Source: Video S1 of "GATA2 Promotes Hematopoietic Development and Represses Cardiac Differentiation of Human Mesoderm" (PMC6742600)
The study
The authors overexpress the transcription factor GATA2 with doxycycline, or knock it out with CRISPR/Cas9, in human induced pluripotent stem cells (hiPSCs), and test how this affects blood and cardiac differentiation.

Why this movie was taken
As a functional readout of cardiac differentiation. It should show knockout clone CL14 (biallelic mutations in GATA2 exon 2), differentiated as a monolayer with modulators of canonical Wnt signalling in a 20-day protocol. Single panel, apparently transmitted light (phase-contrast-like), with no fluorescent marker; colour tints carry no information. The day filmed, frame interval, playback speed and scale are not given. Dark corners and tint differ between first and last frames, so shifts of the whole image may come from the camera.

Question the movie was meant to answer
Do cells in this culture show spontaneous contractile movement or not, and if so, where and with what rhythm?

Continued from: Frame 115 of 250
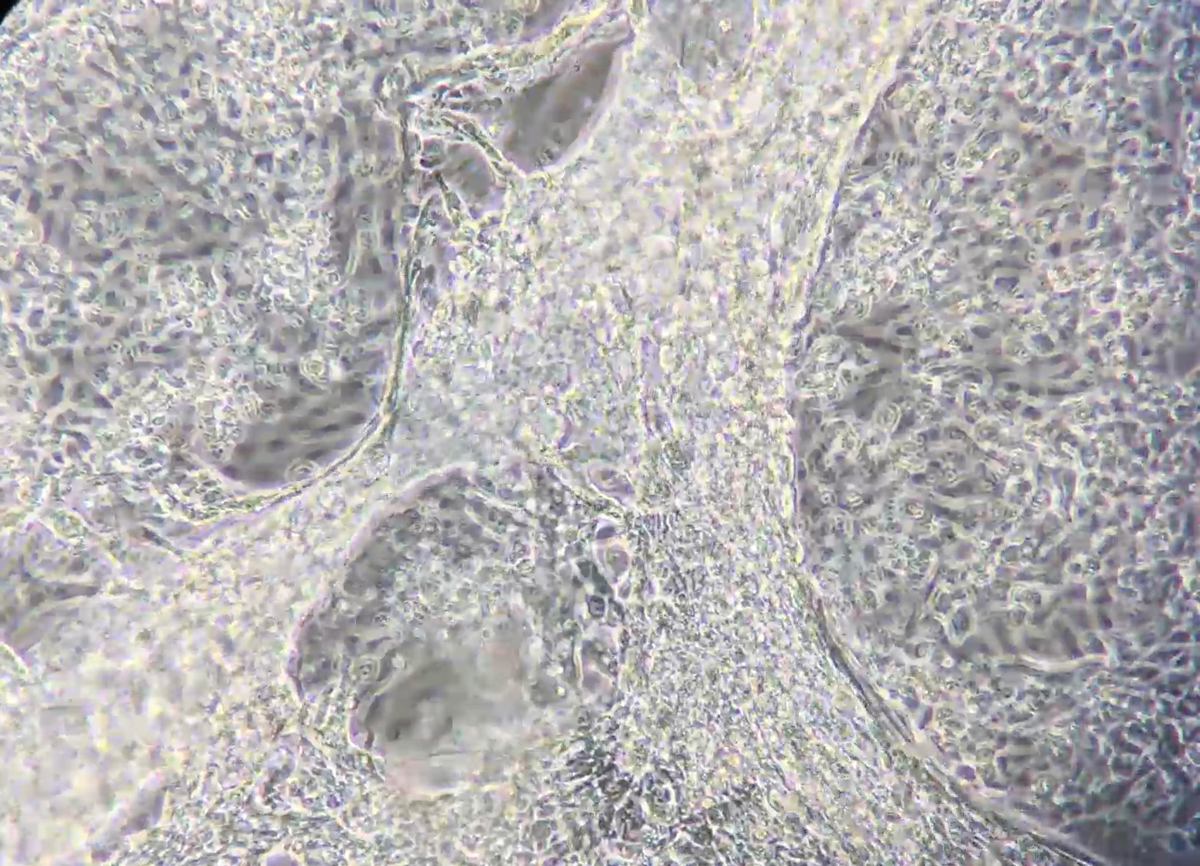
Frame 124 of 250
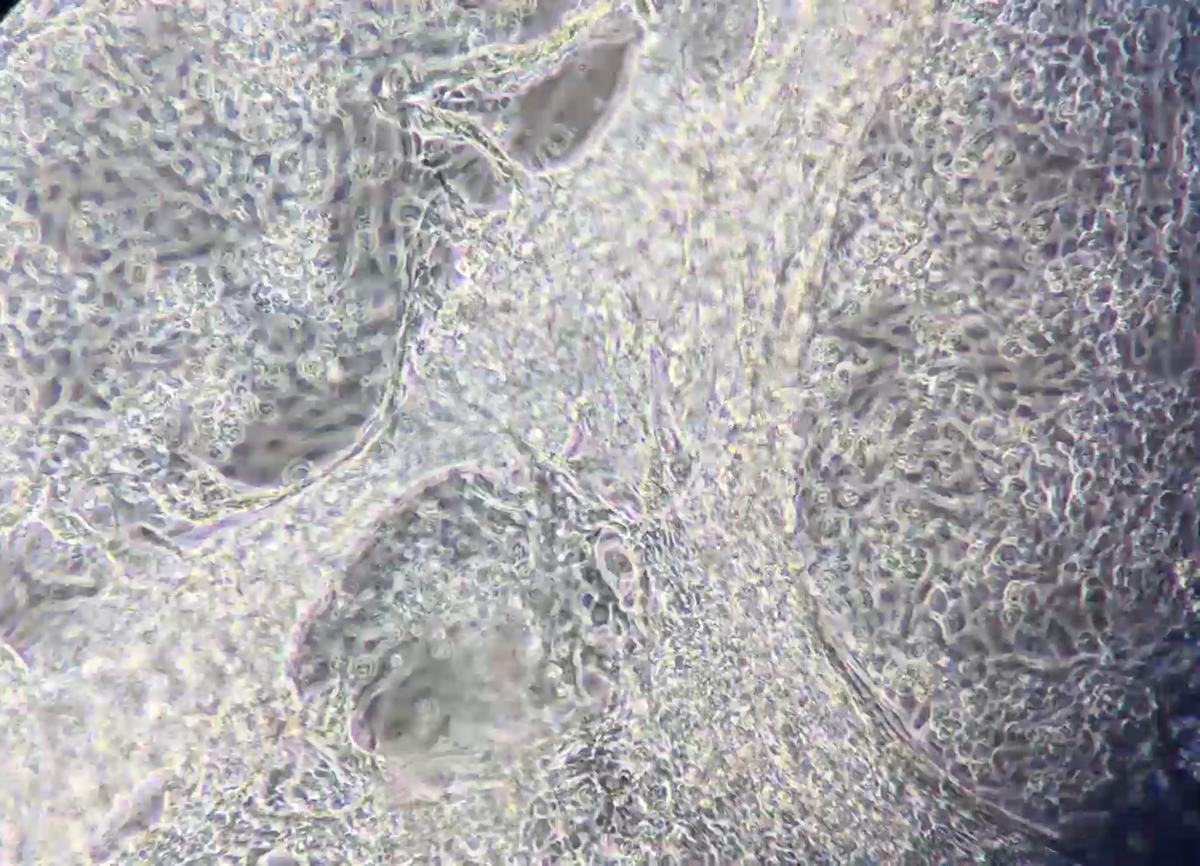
A new contraction starts in the lower cord, about 65 frames after the last one began there. The lower cord loses roughly 11% of its area and pulls the tissue beside the rounded pocket strongly down toward it; the neck and then the upper cord follow. Flank cells do not move relative to one another, so this is a large local shortening and not drift.

The same place leads again, which suggests that the excitation repeatedly enters from the lower end of the cord or from cells just beyond the field. Muscle cells there would shorten as calcium rises, and stretch the neck before excitation reaches it. The sharp oblique line at the neck's edge is where the pulled tissue turns around the pocket. Darkening of the broad flank sharpens the line, but the movement beneath it is real. Regular recurrence with the same order is strong evidence of spontaneous beating.

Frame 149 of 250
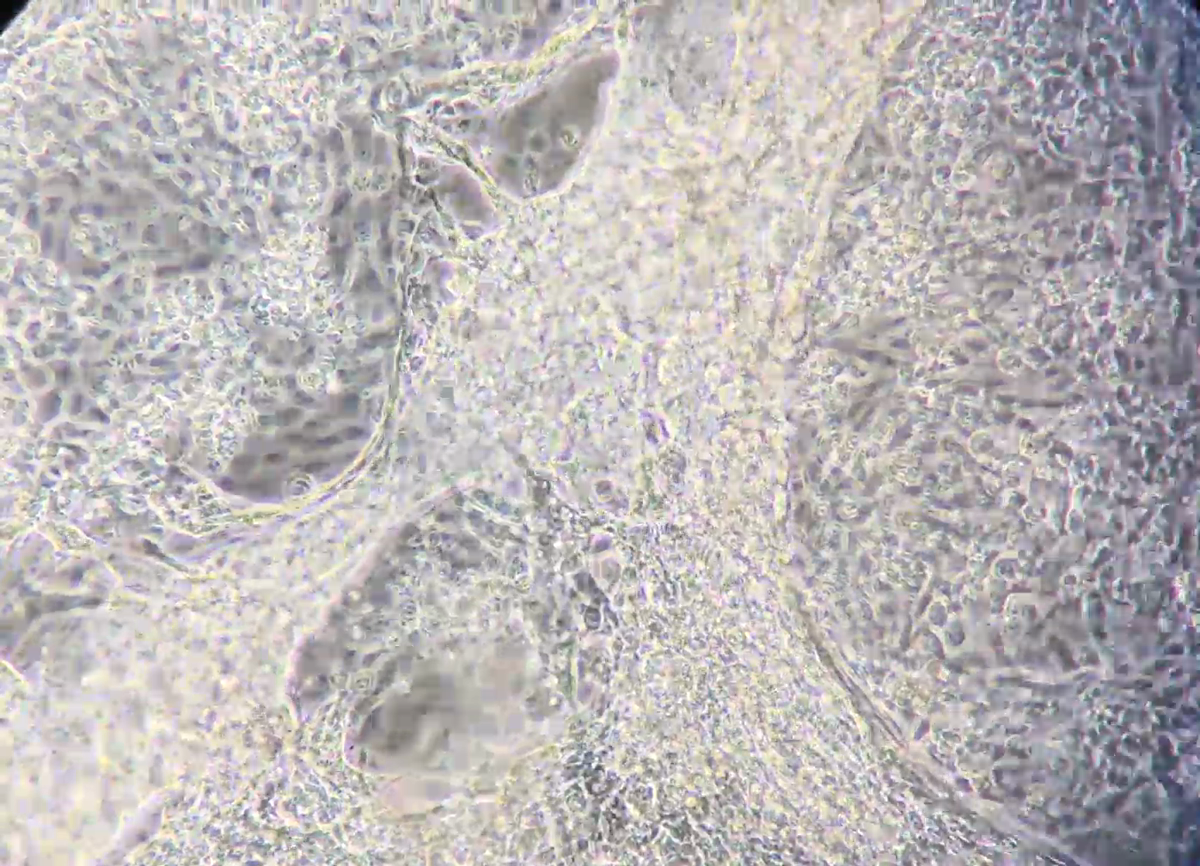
The contraction wave passes up the cord and into the branch, in the same order as before. The neck shortens first, then the upper-middle cord, while the lower cord relaxes and is pulled back upward with the neck. In the last ten frames the branch outside the rounded pocket contracts quickly and begins to draw the neck toward the opposite flank. Late in the interval the whole culture also shifts, which is dish or camera movement and leaves the spacing of flank cells unchanged.

Regions shorten one after another, so the cord moves to and fro even though excitation probably travels one way. Each part is pulled first toward the region contracting ahead of it and then toward the region contracting after it. The fold beside the pocket's rim persists while the neck is bunched, as in the previous cycle, so it follows the tissue's shape and is not purely optical. Cardiomyocytes coupled by gap junctions are the likely source, although no marker confirms this.

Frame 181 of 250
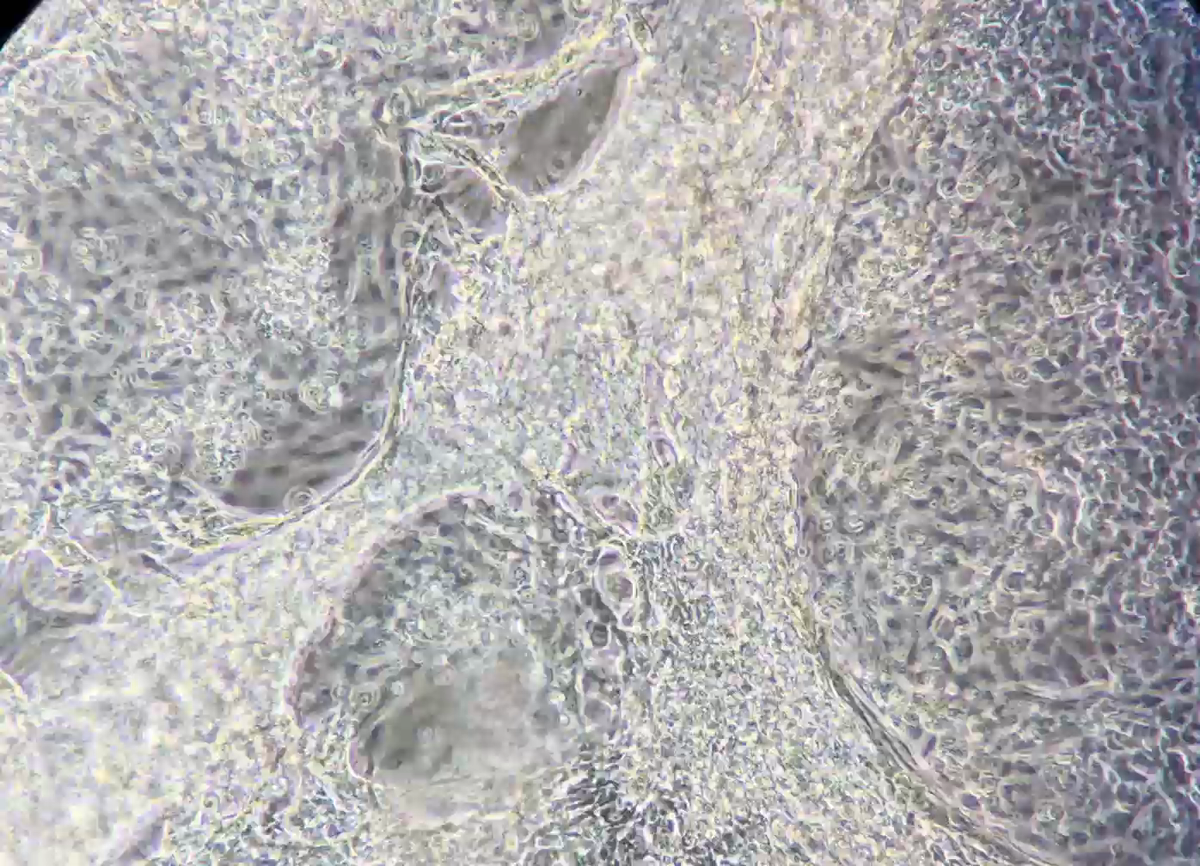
The cord ends its pull and relaxes through another full return. The branch outside the rounded pocket shortens further and holds the neck toward the opposite flank until about frame 163, again some 64 frames after the previous extreme. The neck then moves back about half way, the upper cord follows, and the lower cord is steadily stretched until the end. A large movement of the whole field early on is the dish or camera, because both flanks share it.

The slow return suits calcium clearance with elastic tissue restoring length, and the lower cord's long restretching suggests that the resting region acts as a spring for the contracting one. The neck fold opens as the neck is drawn out, giving the pocket a smoother rim. Three turning points at nearly equal spacing show a regular rhythm in frames. The lower cord is now as stretched as it was just before each earlier contraction.

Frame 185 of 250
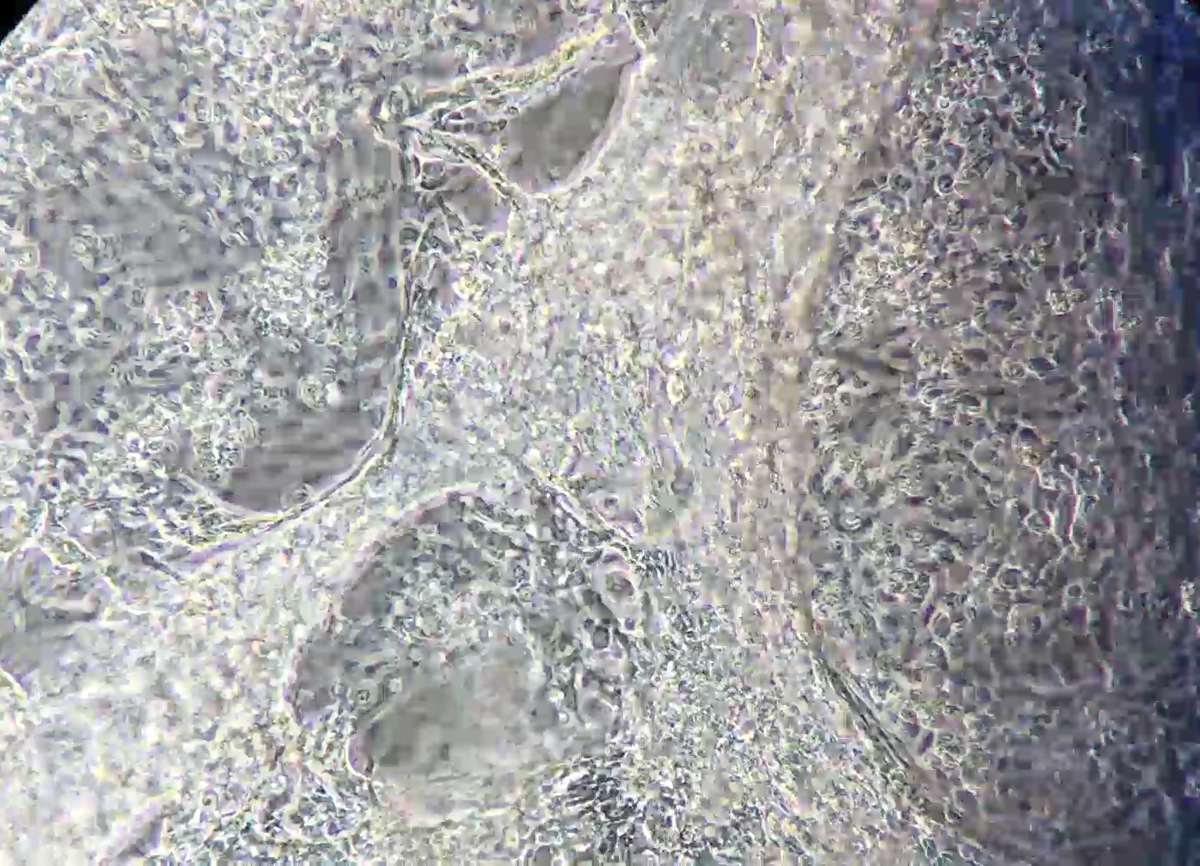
The lower cord begins a strong new contraction, about 64 frames after the last. In only four frames it loses roughly 7% of its area and pulls the tissue beside the rounded pocket, including the small oval structure, toward it. The neck and upper cord are drawn along but have not yet shortened; the neck is, if anything, slightly stretched. Flank cells stay in place.

This speed and starting point match the earlier cycles, and fit muscle cells at the cord's lower end shortening together as calcium rises, ahead of their neighbours. The oblique line at the neck strengthens as the tissue there is pulled around the pocket. The broad flank darkens at the same time, so its sharpness alone would be poor evidence, but the displacement of the cord is clear. The lost cell outlines in that flank are optical and do not mean detachment.

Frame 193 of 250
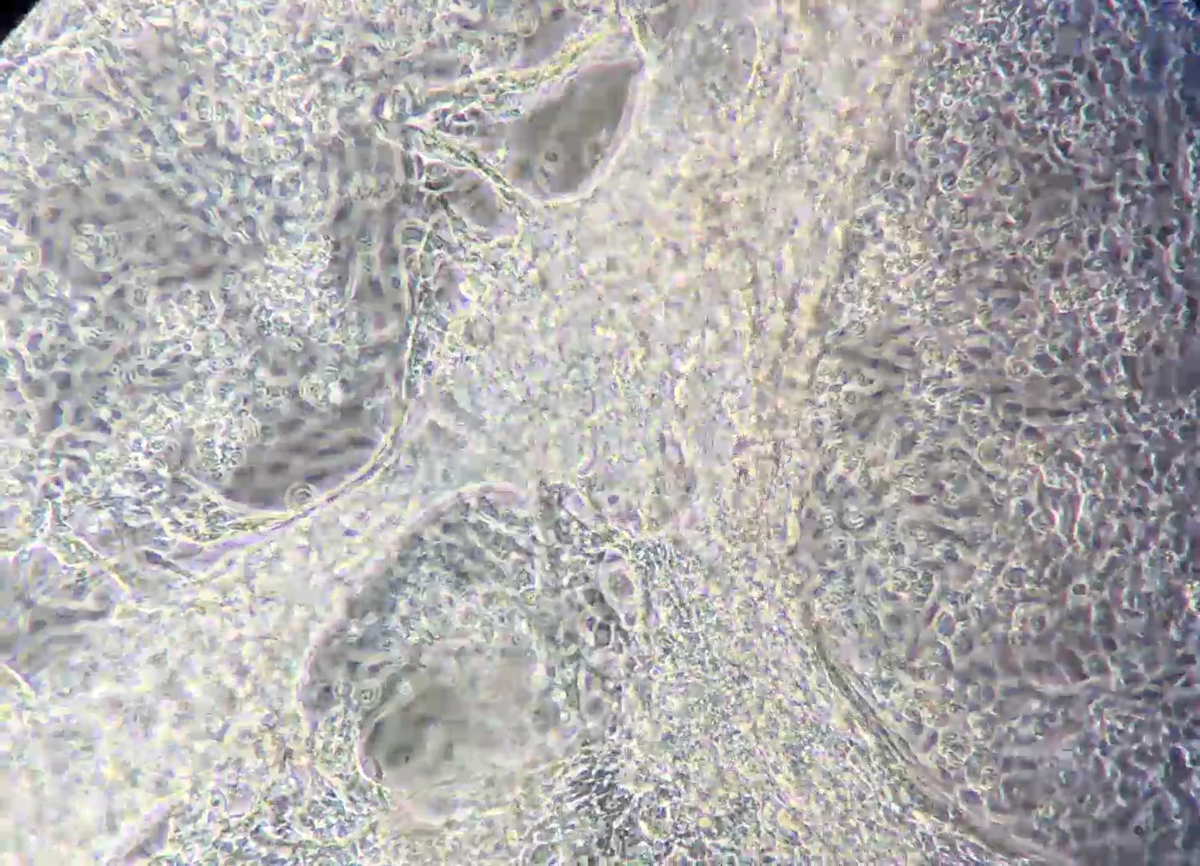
The contraction moves on from the lower cord into the neck and starts to enter the upper-middle cord. The neck loses about a tenth of its area. The upper cord is pulled down toward it, the branch outside the rounded pocket is pulled in from the other side, and the lower cord, now relaxing, springs back upward. These opposing movements converge on the neck while cells in both flanks barely move, which locates the shortening there.

Converging motion is what a contracting region produces when its neighbours are still slack or already relaxing, so the upper cord's shift toward the broad flank is mainly passive here. The order again fits excitation travelling up the cord, probably through coupled cardiomyocytes. The pocket's rim stays arched, so the fold is a poor guide to when a pull begins. The sequence has now run through the neck in the same order three times.

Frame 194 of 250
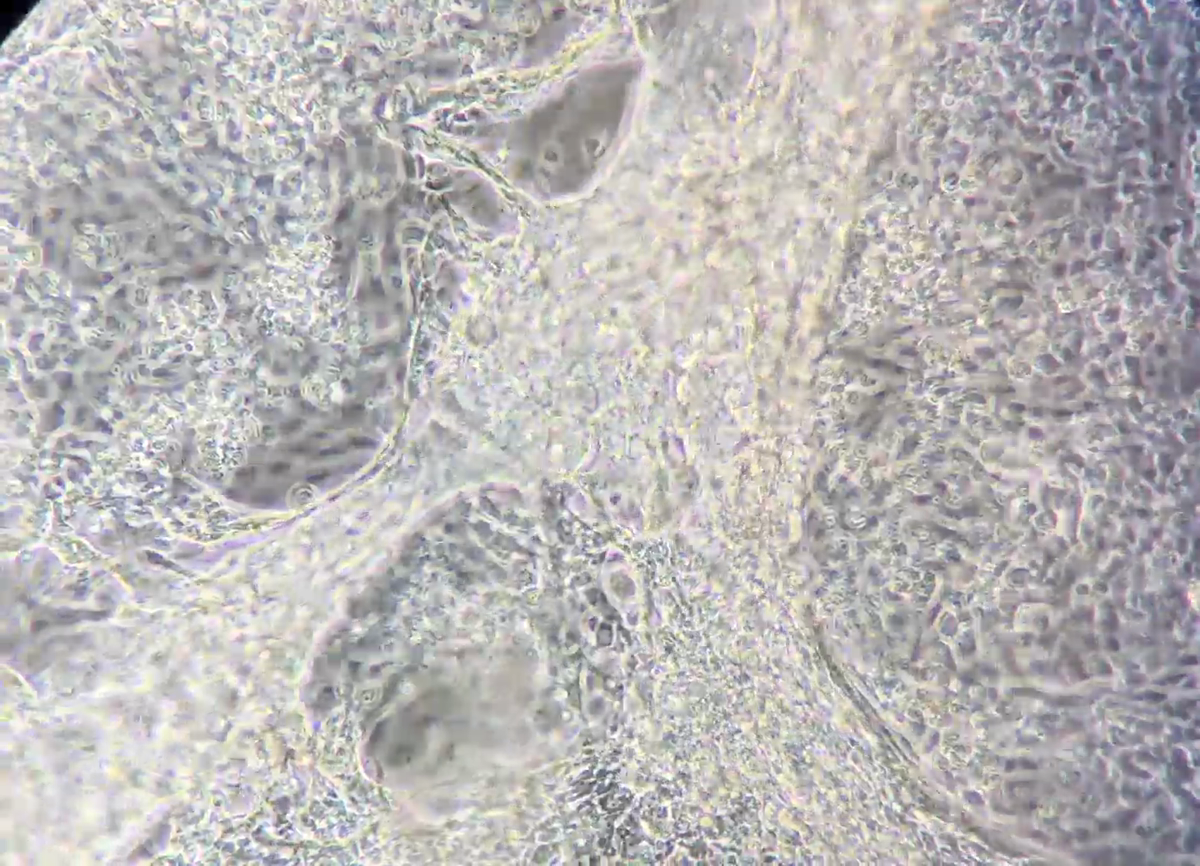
The pull passes from the neck to the upper-middle cord in this single step. The neck, the tissue beside the rounded pocket and the lower cord all jump upward together, and the upper-middle cord loses area. The top of the cord eases slightly toward the opposite flank. The small shift of the whole field toward the broad flank is shared by flank cells and is dish or camera movement.

The cord is therefore not holding tension: its lower parts are relaxing and are being drawn toward the region now shortening. In muscle this is expected as crossbridges release behind the wave and engage ahead of it. The broad flank's altered texture is brightening and compression, and shows no contraction of its own.

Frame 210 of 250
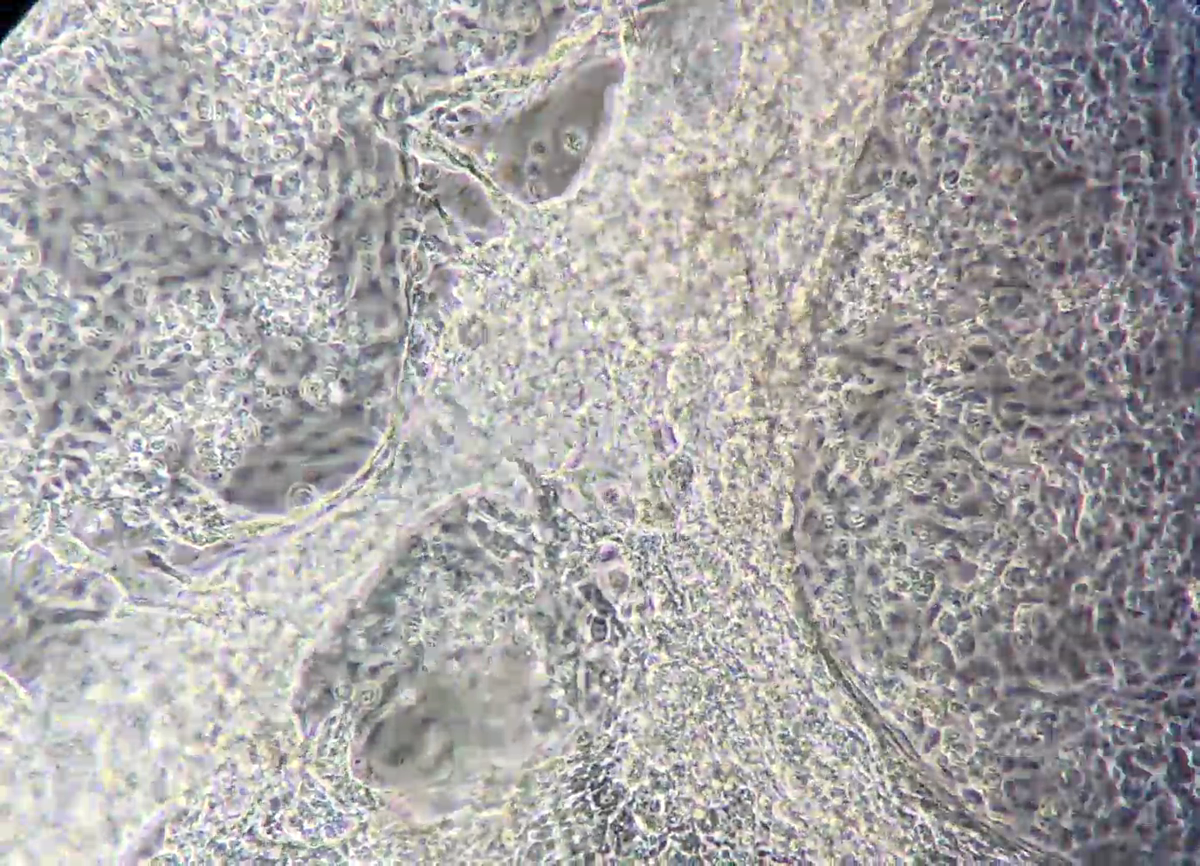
The contraction completes its passage up the cord and then appears in the branch. The upper-middle cord shortens until about frame 204, drawing the neck and lower cord upward. The branch outside the rounded pocket then contracts quickly and pulls the neck toward the opposite flank. Flank cells stay in place throughout.

The movement toward the opposite flank is thus driven by a new region shortening, although relaxation of the cord lets it happen. This settles which stroke is active: the quick shrinking of each region is contraction, and its slower regain of area is relaxation or passive stretch. The border's shift toward the pocket simply follows the neck. The neck fold is visible while the neck is bunched, in keeping with earlier cycles, though darkening also sharpens it. The branch fires about 64 frames after its last contraction, so it keeps pace with the cord at a fixed delay, as expected of tissues linked by conduction or rhythmic stretch.

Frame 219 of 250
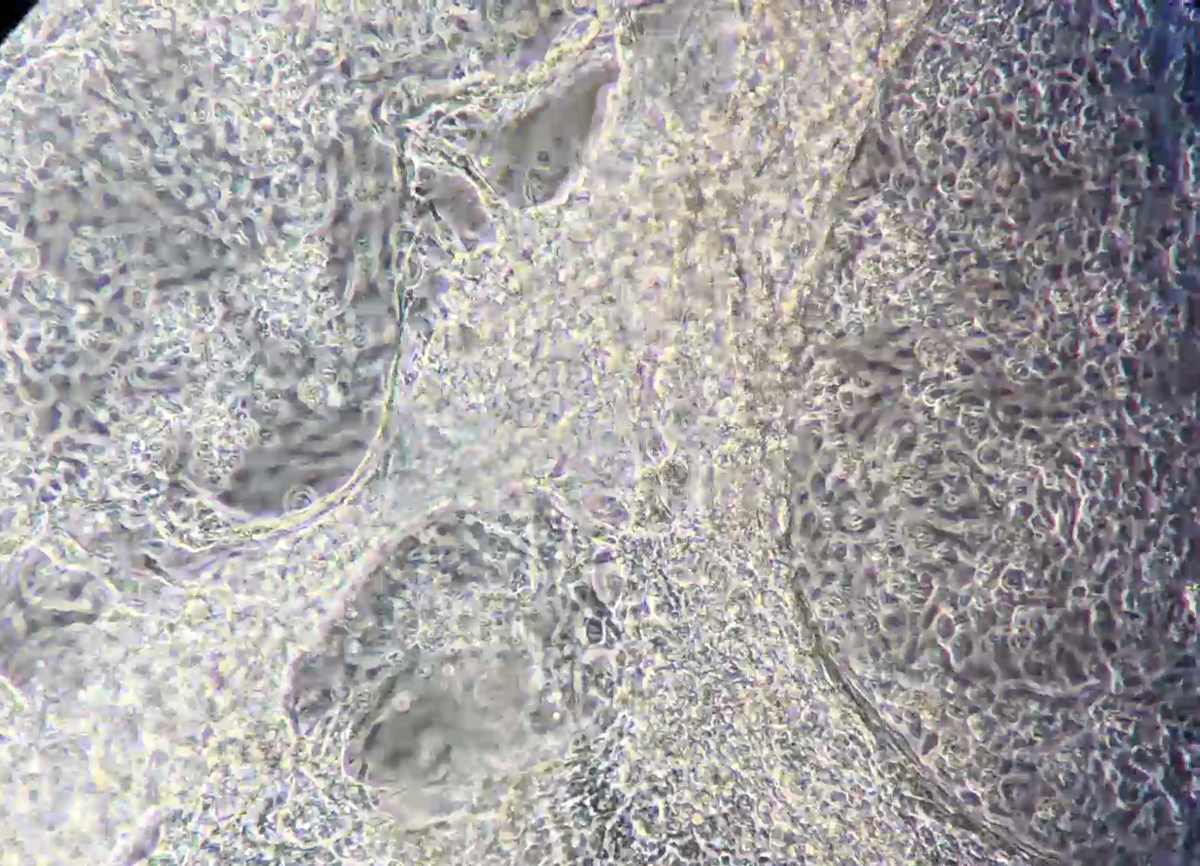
The branch outside the rounded pocket is still shortening, so the neck and upper cord travel farther toward the opposite flank. The branch loses a little more area, and the neck covers the greatest distance, while the upper-middle cord is already relaxing and regains area. The fold at the neck opens as this tissue is stretched, leaving the pocket's rim smoothly arched. Cells in both flanks barely move.

The pull on the neck is therefore external to it: contracting cells in or beyond the branch drag a relaxing cord. This is the same division of labour seen at this stage of each earlier cycle, and it fits muscle cells in the branch being in their late rising phase, with calcium still high. The broad flank's cells look sharper for optical reasons and show no contraction of their own.

